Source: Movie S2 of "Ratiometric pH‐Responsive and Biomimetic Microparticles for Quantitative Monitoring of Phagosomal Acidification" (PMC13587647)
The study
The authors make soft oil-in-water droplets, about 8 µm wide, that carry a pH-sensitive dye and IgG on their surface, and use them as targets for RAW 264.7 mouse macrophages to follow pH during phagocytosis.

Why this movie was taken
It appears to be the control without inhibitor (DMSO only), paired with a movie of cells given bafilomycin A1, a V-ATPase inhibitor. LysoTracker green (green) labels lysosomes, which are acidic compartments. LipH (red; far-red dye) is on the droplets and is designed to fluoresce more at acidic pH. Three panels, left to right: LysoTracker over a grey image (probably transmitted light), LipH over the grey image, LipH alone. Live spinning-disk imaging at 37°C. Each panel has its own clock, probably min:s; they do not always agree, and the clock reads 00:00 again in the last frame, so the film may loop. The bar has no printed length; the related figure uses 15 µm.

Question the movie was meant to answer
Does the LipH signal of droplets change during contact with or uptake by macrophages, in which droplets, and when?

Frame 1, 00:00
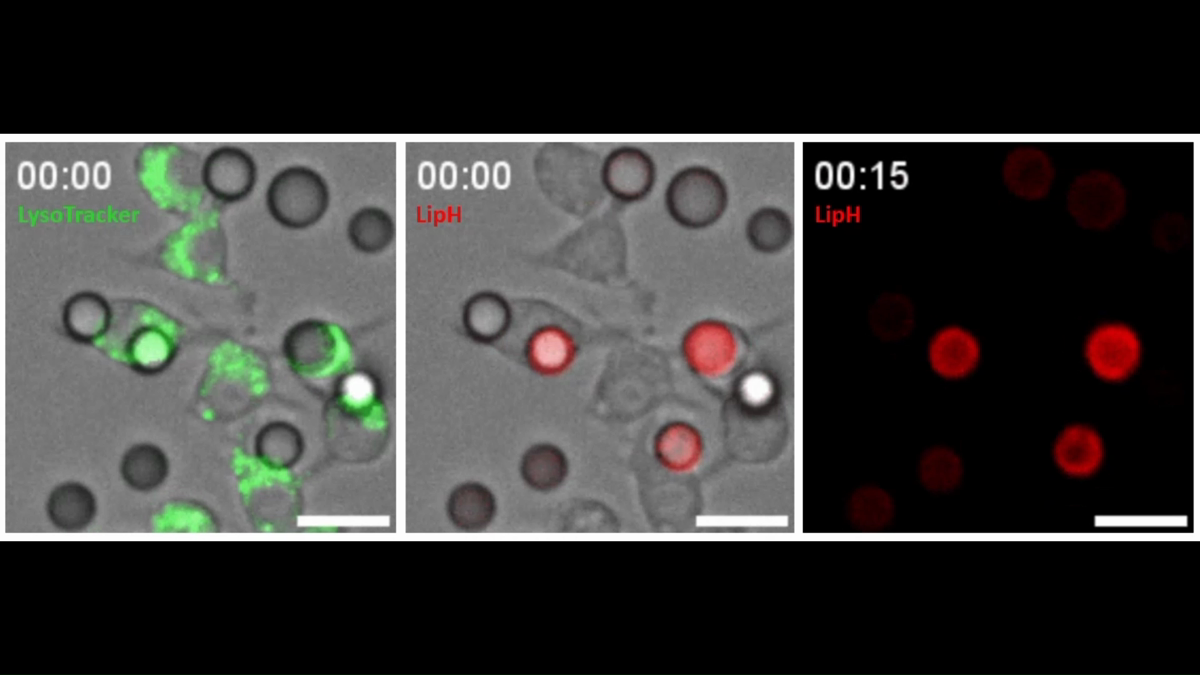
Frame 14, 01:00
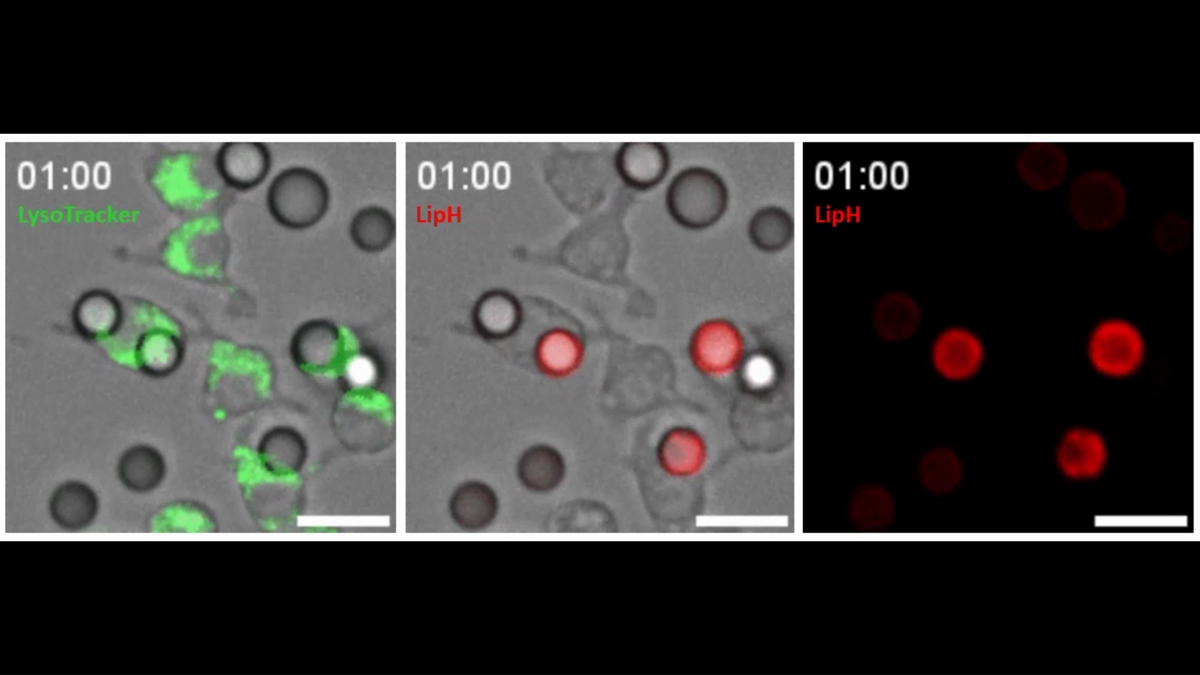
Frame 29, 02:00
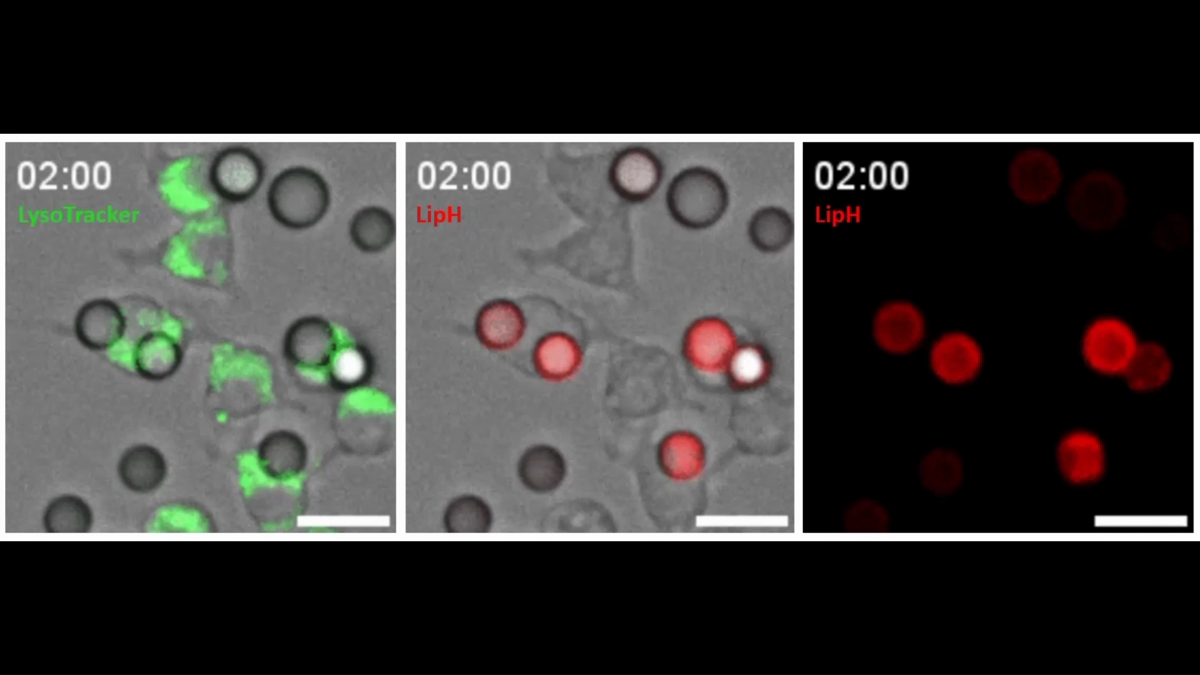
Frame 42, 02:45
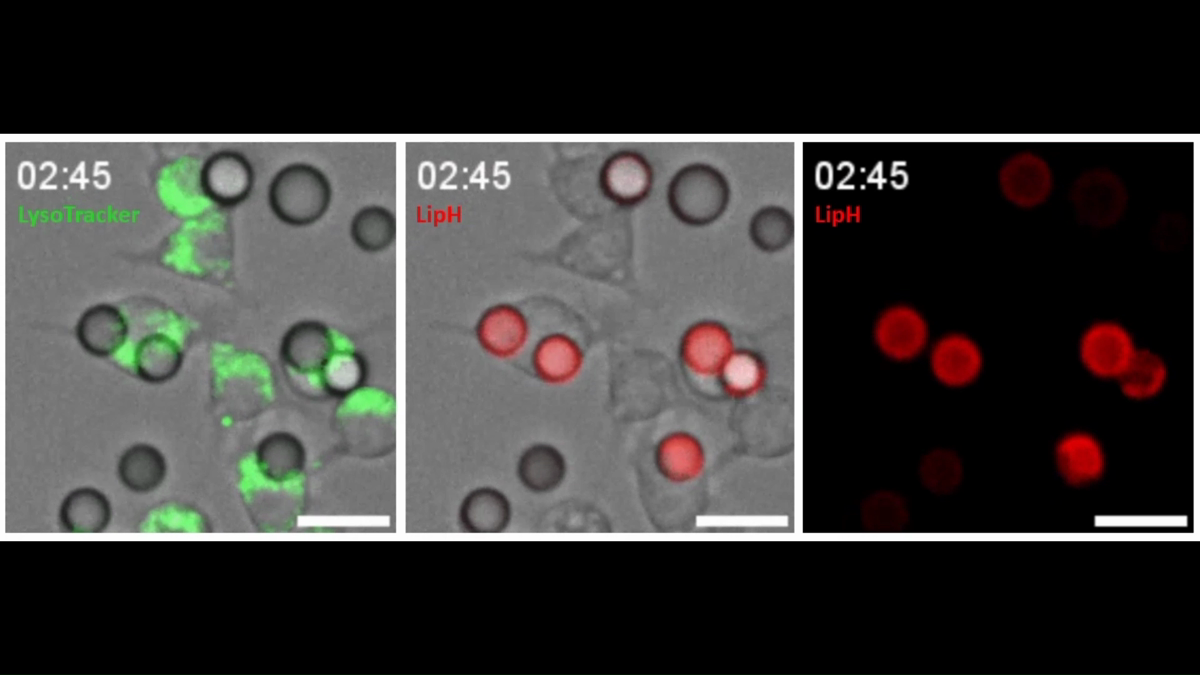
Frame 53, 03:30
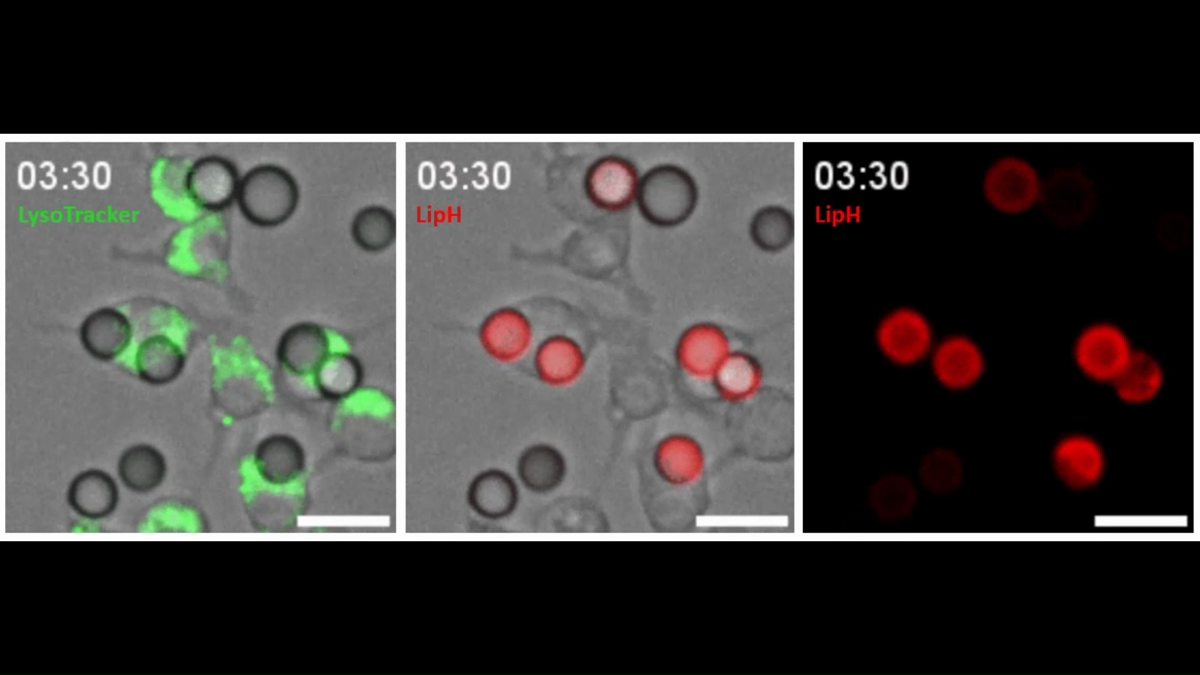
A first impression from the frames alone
LipH-bright droplets lack a complete LysoTracker ring. Frames: six droplets become or stay strongly LipH-bright, yet none shows a closed LysoTracker rim at any time. LysoTracker stays in crescents or wedges on the cell-body side, even minutes after LipH has levelled off. Established: LysoTracker is a weak base that should also accumulate in a sealed acidic phagosome. Inference: the aqueous lumen around a tightly wrapped droplet may be too thin to hold visible dye, the phagosome may be only mildly acidic, or LipH may also respond to something other than bulk pH, such as membrane contact or lipid exchange at the droplet surface. The last option matters for what the probe measures.

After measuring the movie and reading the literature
Acid-bright droplets show no obvious lysosome-dye ring
In one movie, six of six droplets whose acid-sensing dye is bright at macrophages never show a visible closed ring of the acid-seeking dye LysoTracker, but brightness settings and the probably thin space around each droplet can explain this, so it does not show that the acid sensor is wrong.

Macrophages wrap IgG-coated oil droplets and acidify the sealed compartment. LipH on the droplet reports that acid; LysoTracker should be trapped in acidic compartments, so the first reader expected a green ring around each LipH-bright droplet and saw none.

The tests that would name the cause, raw z-stacks, unclipped green, a closure marker and bafilomycin added late, cannot be run here. The cause is untested.

The observation holds. In one movie, six of six bright droplets keep a dark rim gap of at least 60 degrees in all 39 steps, median 85 to 210 degrees, even after LipH climbs from 11 to 157 in A, 1 to 134 in D and 27 to 128 in F. Synthetic rings show that a rim of about 3% of the lysosome ceiling is excluded in three of six (A, C, E), not in B, D and F.

The absence says less than it seems. Lysosomes are clipped, while two of three nuclei sampled are as dark as background; bafilomycin-treated cells show diffuse green of 16 to 26, implying another display range. LipH, a surface dye, appears as a nearly filled disc, so the image is blurred in z or projected. Against a true absence, averaging leaves a faint rim: five of six bright droplets exceed every free one, F barely, A not at all, and one free droplet also rose. That is near compression noise.

I infer young phagosomes with a thin aqueous layer and few fused lysosomes, whose little dye is lost beside packed lysosomes. On beads in epithelial cells, LysoTracker labelling already lags acidification; what remains new is the same-droplet version in six macrophage targets.

The interesting rival, that LipH senses contact or lipid exchange, is weakened but not excluded. The paper calibrates LipH against pH and reports negligible enhancement under bafilomycin. Yet in that movie two of five droplets brighten on moving onto cells, one from about 18 or less to 36 on a background of 10; focus also changes then, and the red scales of the two movies differ. Focus matters here too: LipH rises as the transmitted-light core dims in four of six droplets, but not in B or C.

The paper's text uses LysoTracker only to confirm bafilomycin action. No figure image could be opened, so Fig. 4D is unchecked. Neither companion movie can test repetition. The observation is real; the doubt about the probe is not established by it.

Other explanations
1. Display scaling or image plane alone hides a normal shell (about 15% alone; probably contributes). For: clipping, black-level signs, weak rim in up to 5 of 6. Against: a shell near lysosome brightness is excluded in the displayed image.
2. LipH also responds to contact, wrapping or lipid exchange (about 6%). For: LipH rises while much of the rim lacks LysoTracker; in S3, 2 of 5 followed droplets brighten as they move onto cells even with acidification blocked: one from below threshold (about 18) to 36 on a background of 10, the other about 20 to 25; they then flicker or fade. Against: that rise is small on the display, and in at least one coincides with its core darkening, so focus may cause it; paper's pH calibration, pKa about 6.7, and bafilomycin averages. S2 and S3 red scales differ (background 0 vs 10), so raw sizes cannot be compared.
3. Focus change as sole cause of the LipH rise (about 4%; a real confound). For: LipH anticorrelates with transmitted-light core brightness in 4 of 6: A -.97, D -.89, E -.93, F -.74; D jumps as its core dims. Against: B 0.0 and C -.24; B's core dims 172->119 with LipH only 118->142; F keeps rising after its core levels.
4. Not yet sealed (about 3%). No closure marker in S2. Against: strong sustained LipH in 6 of 6.
5. Only mildly acidic (about 2%). Paper finds pH about 5 within about 6 min in 7 other droplets; S2 has no ratio dye.

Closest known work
Nearest: PMC2699028 (opened, passages). Inert beads in epithelial cells; the LysoTracker-colocalisation curve significantly lags the bead-borne FITC acidification curve. Same: the bead's pH dye reports acid before LysoTracker marks the phagosome. Differs: separate beads, epithelial cells, tens of minutes, dye loaded and rinsed, read as lysosome fusion. Left as new: only the same-droplet, same-frame version in macrophages with oil droplets, six droplets.
PMC7744523 (opened, passages): LysoTracker Green in HL60 cells; most zymosan phagosomes positive at 2 h, negative ones marked in its time-lapse. Differs: porous biological targets, complement uptake, late times.
PMC7829662 (opened, passages): review; proton pumps acquired gradually by fusion with endosomes, then lysosomes. Background.
PMC12377716 (opened, passages): LysoTracker for lysosome content; weak match.
PMC2796722 (search result only): V-ATPase delivered rapidly by endosome fusion.
PMC13587647: the source paper.

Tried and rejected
Single-frame thresholding for the dark arcs: compression noise and neighbouring lysosomes dominate, so steps were averaged and dark arcs selected. Two free-droplet tracks drifted (bl2, topbig) and were redone; free_big and free_bl2 remain imperfect late. B's early green core (78 falling to about 0) read as dye in the droplet: set aside, as it fades while the bright core dims, fitting overlying or lensed lysosome light. LipH correlating with lit rim fraction (A .83, D .89, F .97, E .55) read as LysoTracker recruitment to the phagosome: not accepted, because droplets also move into the lysosome-rich cell body, but recruitment is not excluded. Raw LipH comparison of S2 and S3: not quantitative (red background 0 vs about 10). The paper's text was opened before the rim measurements were finished, so those were not made blind.

